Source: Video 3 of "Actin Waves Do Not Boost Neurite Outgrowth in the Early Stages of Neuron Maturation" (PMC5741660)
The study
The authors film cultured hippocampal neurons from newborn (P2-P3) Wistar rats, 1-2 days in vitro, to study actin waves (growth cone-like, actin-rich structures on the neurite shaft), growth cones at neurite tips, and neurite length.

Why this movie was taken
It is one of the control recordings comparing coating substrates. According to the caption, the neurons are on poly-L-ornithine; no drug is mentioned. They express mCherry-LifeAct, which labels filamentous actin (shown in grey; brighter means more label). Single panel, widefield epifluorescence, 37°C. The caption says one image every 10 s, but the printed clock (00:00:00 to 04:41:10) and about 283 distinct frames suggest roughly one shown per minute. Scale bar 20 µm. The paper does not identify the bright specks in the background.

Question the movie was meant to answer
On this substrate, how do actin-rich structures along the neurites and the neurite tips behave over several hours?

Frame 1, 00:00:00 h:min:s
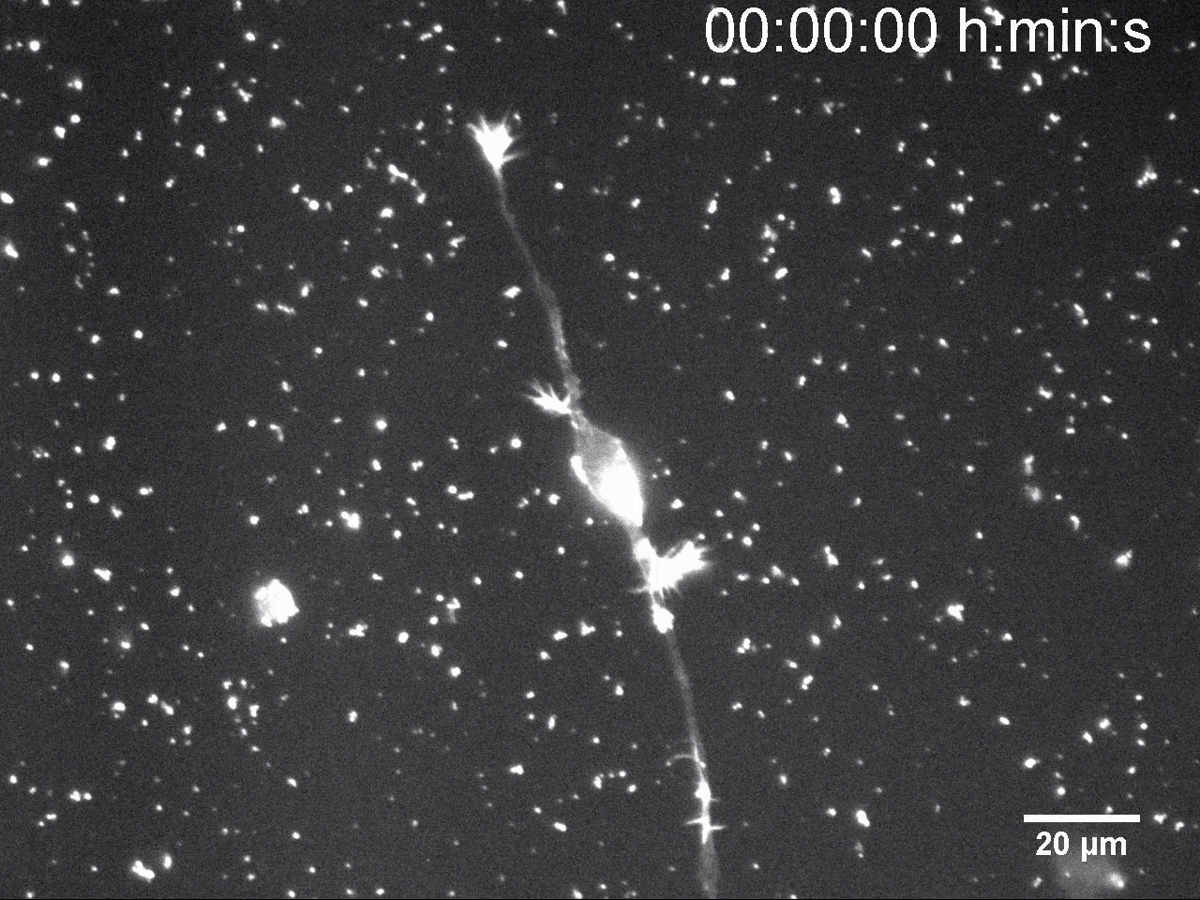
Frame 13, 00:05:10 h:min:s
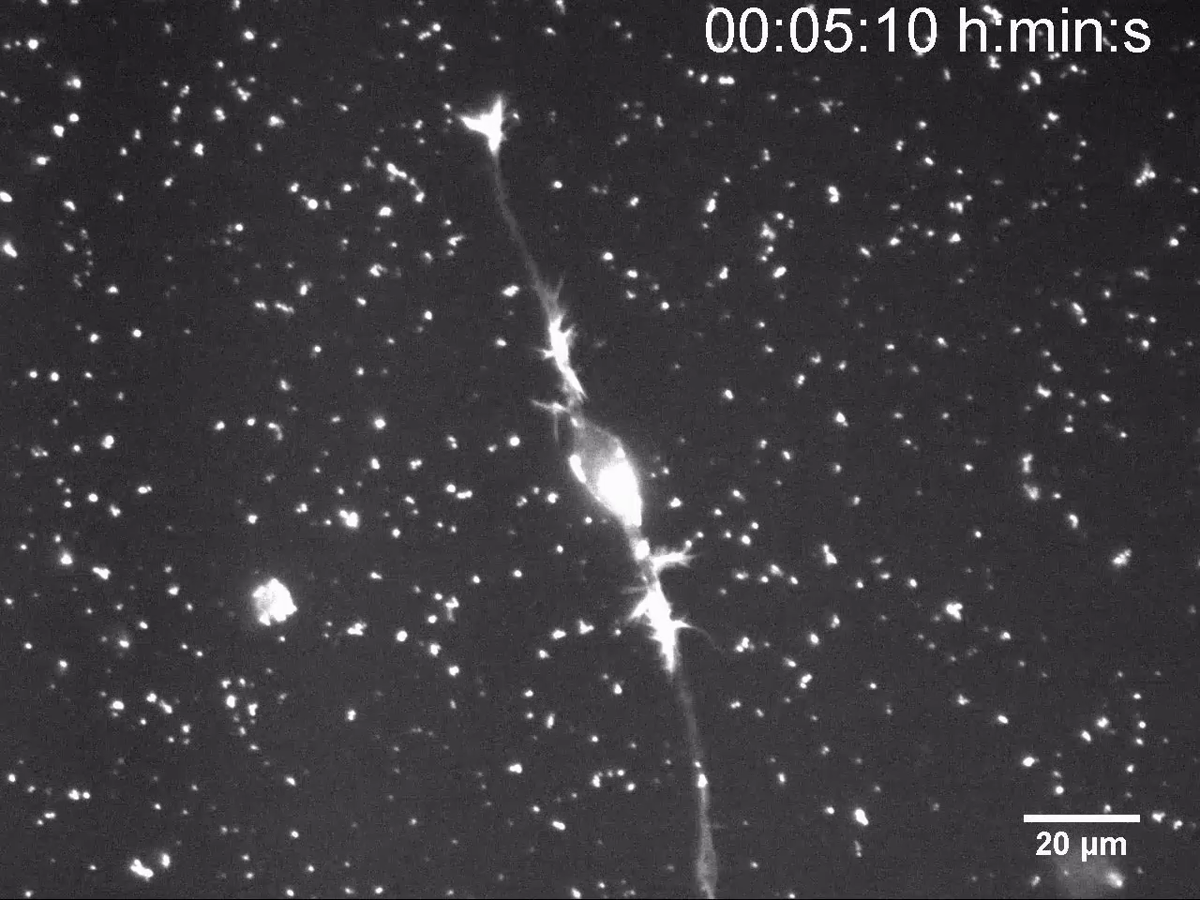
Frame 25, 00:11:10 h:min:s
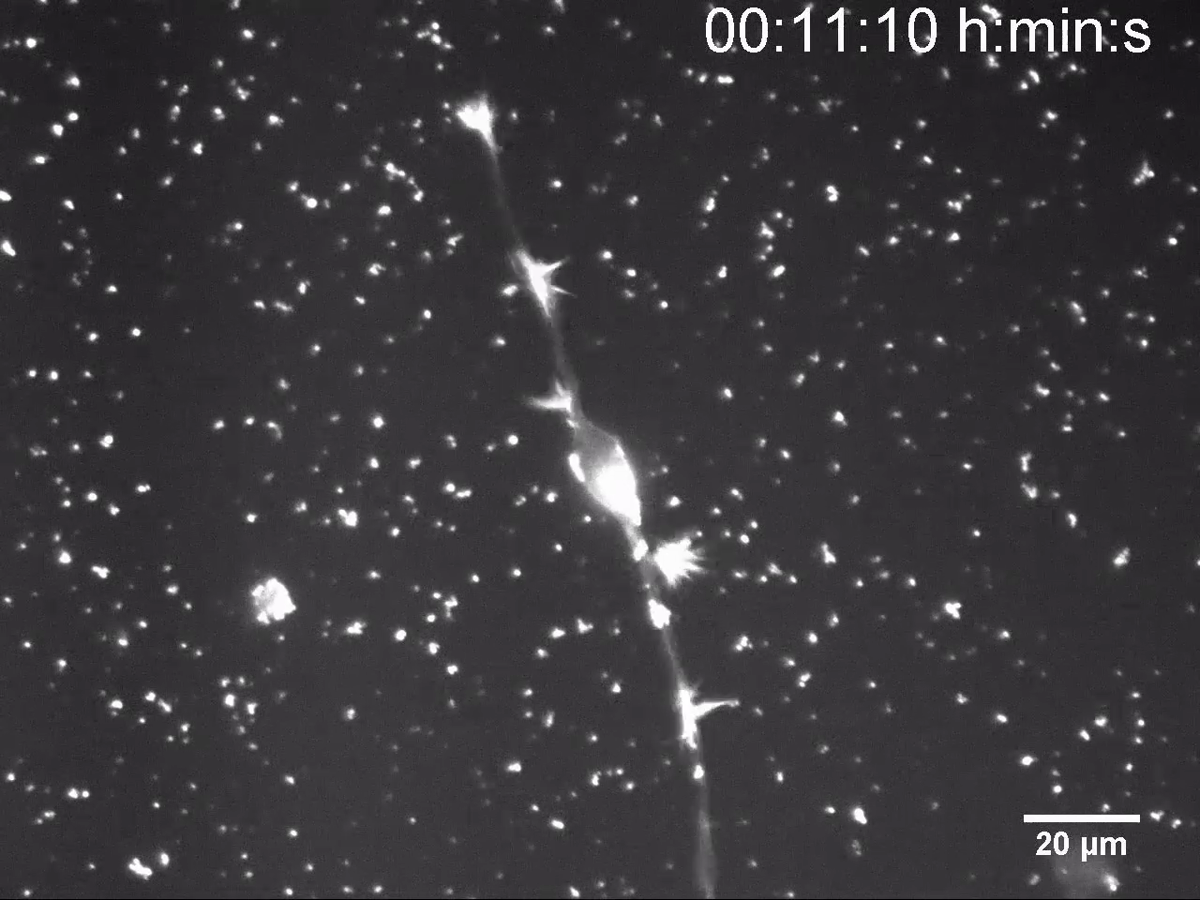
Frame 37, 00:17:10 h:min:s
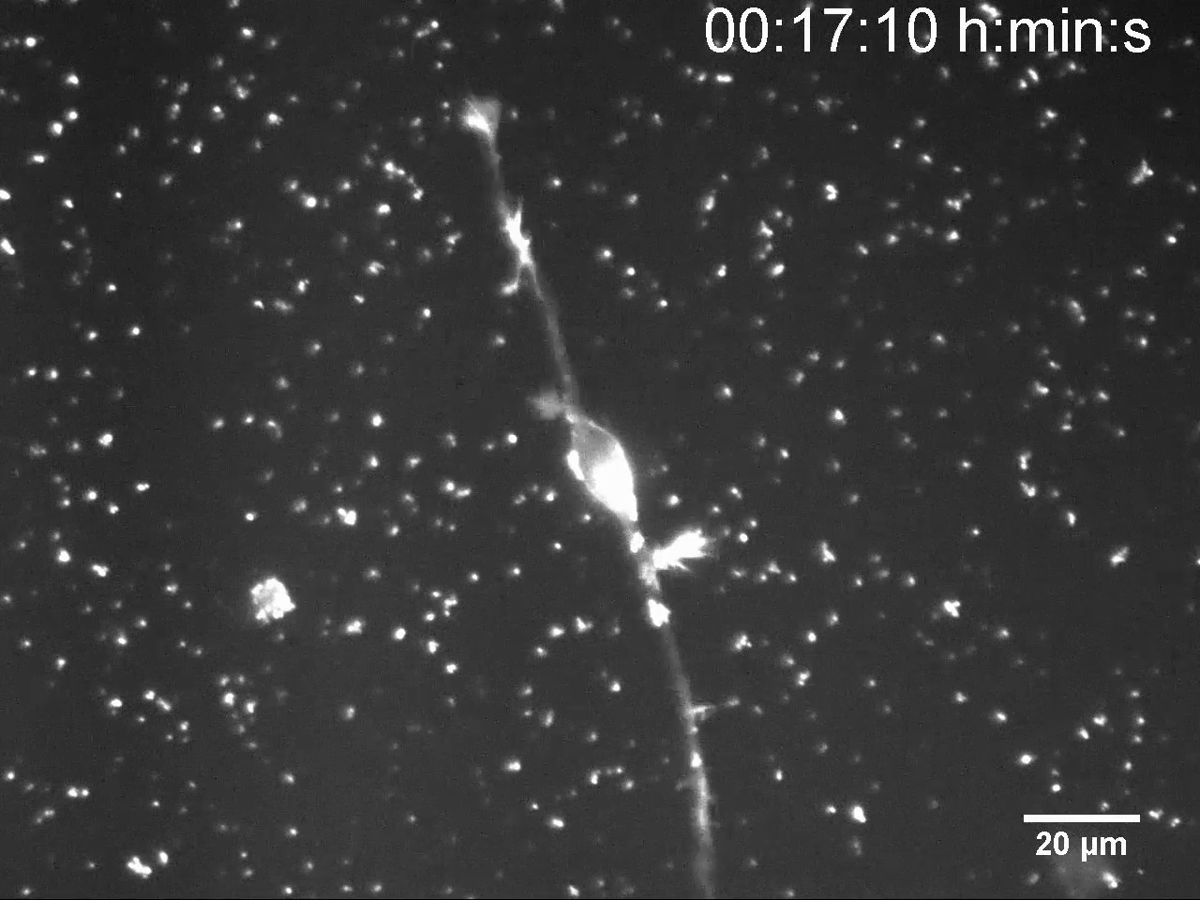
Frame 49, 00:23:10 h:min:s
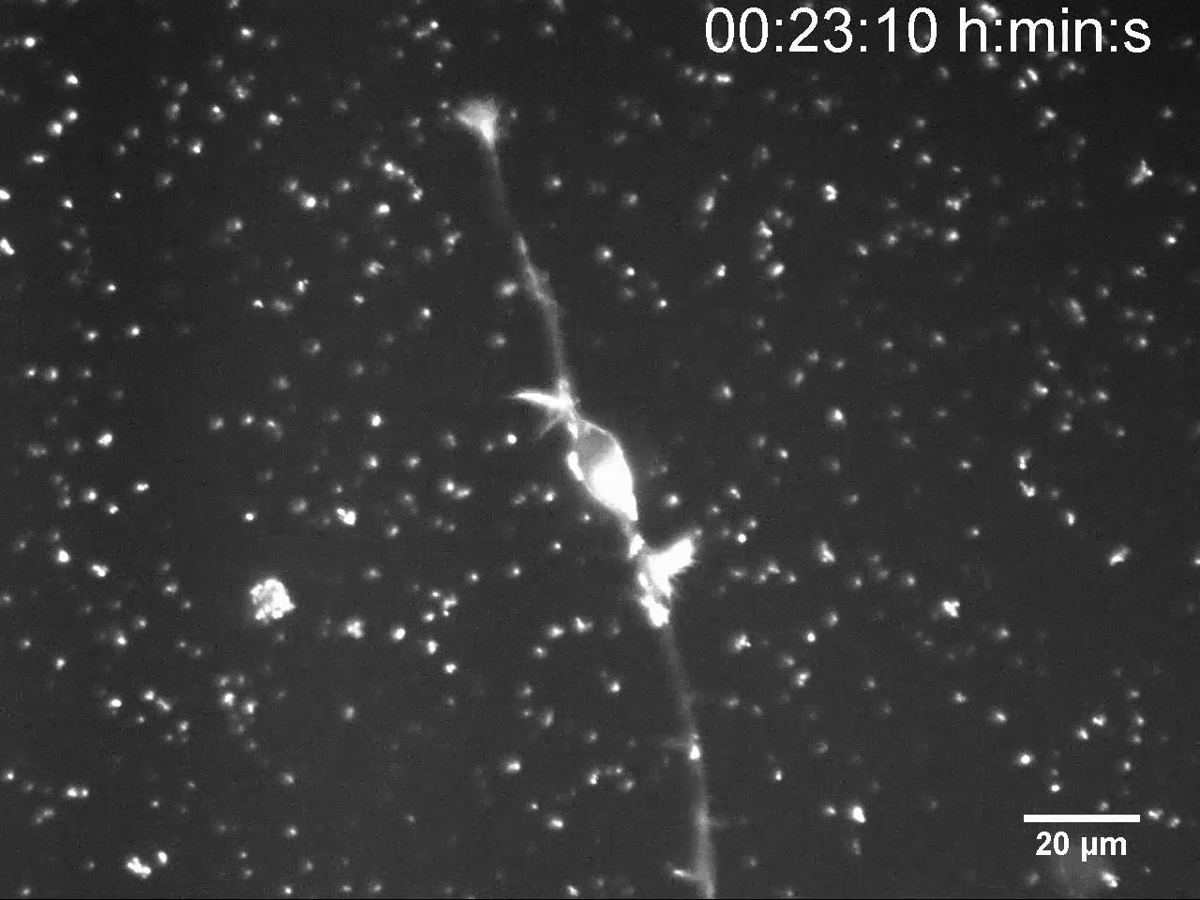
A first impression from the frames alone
Both neurites launch actin waves nearly together, about every 24-25 min, as if paced by one cell-wide clock. Seen: at about 5, 31, 55, 80, 103 and 127 min (frames 13, 65, 113, 162, 210, 258), actin-rich masses sit on both neurites at once, mostly within the proximal shaft. The kymograph of the longer neurite shows about six outward streaks at near-even spacing, roughly 43-52 frames apart. Launch times in the notes pair up: longer neurite about 0, 26, 49, 77, 98 and 119 min; visible-tip neurite about 1, 27, 53, 72, 95 and 120 min, although the last visible-tip build-up stalls. The notes give a rhythm for each neurite but do not compare phase. Established: a growth-promoting signal or shared monomer pool in the soma could reach both neurites. Inference: independent triggers should drift apart, and competition for limited actin should favour alternation, so near-synchrony points to a common somatic trigger (for example calcium, small GTPase or kinase pulses, soma contraction, or refilling of a shared actin pool). Two independent sites with similar periods that began in phase at the first frame could stay roughly aligned for a few cycles. A disturbance at the start of imaging could also have reset both.

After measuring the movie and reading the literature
Two neurites fire actin waves together, then drift
In one young rat neuron, waves of actin left the cell body along two opposite neurites at nearly the same time for six of eight compared rounds, about 24 minutes apart; the match then broke down, and other cells checked did not clearly show it.

The tests that a common clock needs either failed or could not be run. Interval deviations in the two neurites do not covary, a whole-movie circular shift gives p = 0.195, and no other cell clearly repeats the pattern. No soma reporter or perturbation exists in these files. What remains is a sound observation in one cell.

Actin waves are growth cone-like swellings that leave the base of a neurite and crawl to its tip. Here, registered kymographs show outward streaks on both sides of the cell body. Waves passed mid-shaft in the upper neurite at 7, 31, 53.5, 78.5, 103 and 125.5 min and in the lower at 7.5, 31.5, 56.5, 82, 102.5 and 126.5 min: six pairs, mean difference -1.3 min, SD 1.6. Extrapolated to the bases, pairs differ by up to 5.5 min, so launches match less tightly than passages. Background brightness and focus barely track the waves (0.18 or less), while the two shafts correlate at 0.84. This is not an imaging artefact.

Then the match ends. The next two pairs differ by 9 and 15.5 min. The upper neurite fires once after 15 min and carries on mostly at 22-25 min; the lower slows and weakens. Correlation falls to -0.33 and -0.10.

Is coincidence enough? Each train is regular, so two that begin in phase stay so for several cycles. With equal periods, independent trains match this well about 9% of the time at 5% jitter and 2% at 10%. If periods could differ, the match is rarer, 0.03-2.6%, which is the best argument for coupling. Against it, interval deviations correlate at -0.23, from only five intervals, and the window was chosen after the pattern was seen.

Video 1's two long neurites are no better aligned than shifted trains. Two DiI-stained bipolar cells in Video 4 launch from opposite poles at different times by eye. Video 6 before blebbistatin has too few launches to decide.

The paper plots one neurite, apparently the upper one, in Fig. 1E and no passage found compares the two. The nearest known result is a somatic actin oscillator of about 25 min whose waves each enter one neurite. Waves in different neurites have also been described as patternless. A stripe-culture study shows that the interval depends on proximal width, and holds branch-to-branch correlations in a figure I could not open. Similar shafts could share a period without a signal.

I favour similar local rhythms, in phase by chance or weakly coupled (70%), over a somatic pacemaker whose lower branch failed (25%). Cause and mechanism are untested.

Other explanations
1. A somatic pacemaker gates both bases and the lower neurite later stops responding (about 25%). For: P is small when periods may differ; a somatic actin oscillator at 2.6 ± 0.7 waves per hour is published (PMC13538037); the upper train afterwards mostly kept 22-25.5 min spacing while the lower weakened, so loss of response in one branch could explain the mismatch. Against: no positive interval covariance; an upper interval of 15 min (125.5-140.5 min) followed by a lasting phase shift; no repeat in 2 judged movies; the published oscillator sends each wave into one neurite, not two. No reporter of a pacemaker is in the movie.
2. Start of imaging reset both bases (about 4%). For: both first launches extrapolate to about 0 min. Against: frame 1 already shows an actin mass about 50 µm out on the lower neurite, which at about 2 µm/min left some 24 min before filming (inference), so the lower rhythm seems to predate it.
3. Focus, brightness or drift artefact (about 1%). Against: speck and focus correlations of 0.18 or less and directional streaks.
4. Shared actin pool. If competitive it predicts alternation, not seen in the first 130 min; synchronous refilling cannot be separated from rival 1 here. Soma brightness against the upper shaft gives -0.33 to 0.41 depending on lag, on a saturated and partly defocused soma, so it is not informative.

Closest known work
PMC13538037 (opened, passages read): nearest. Same: a rhythm of somatic actin waves, 2.6 ± 0.7 per hour, 25 ± 7.5 min between extension and retraction phases. Differs: cortical neurons, and each wave enters a single, stochastically chosen neurite; here both neurites carry one per cycle. What is left as new is only that near-simultaneous launching in both neurites, in one cell, for six cycles.
PMC4805541 (opened, passages read): waves scored by eye in all neurites of one hippocampal neuron enter different neurites at different times 'without an obvious pattern or frequency' (Fig. 1f). Opposite outcome to this cell, in line with Video 1.
PMC5372798 (opened, passages read): hippocampal neurons on stripes; inter-wave interval scales with proximal neurite width, a coupling-free reason for equal periods. Its Fig. S3 reports directional correlations between subsequent waves in the two branches; it could not be opened and may already settle the question.
PMC5741660: source paper (opened).
PMC5484694 (not opened, abstract only): axon-to-soma calcium waves that inhibit other neurites; different direction and effect.

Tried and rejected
A sheared projection to a single launch time lost the first wave at the edge and under-fitted speed, so its 0.94 correlation at a -24 min lag and circular p of 0.054 were dropped for passage times at fixed distances. First kymograph paths for Videos 1 and 6 missed the right neurites and were redrawn. First Video 4 crops were misplaced and redone. Automated peak picking in Video 1 misses or merges some faint waves, so its p values are a coarse check; the kymograph does show clear streaks in both neurites. Video 6 was first counted as a negative; with about 3 launches per side and different path origins it is now called undecided. Soma brightness was rejected as a pacemaker readout because of saturation and defocus.

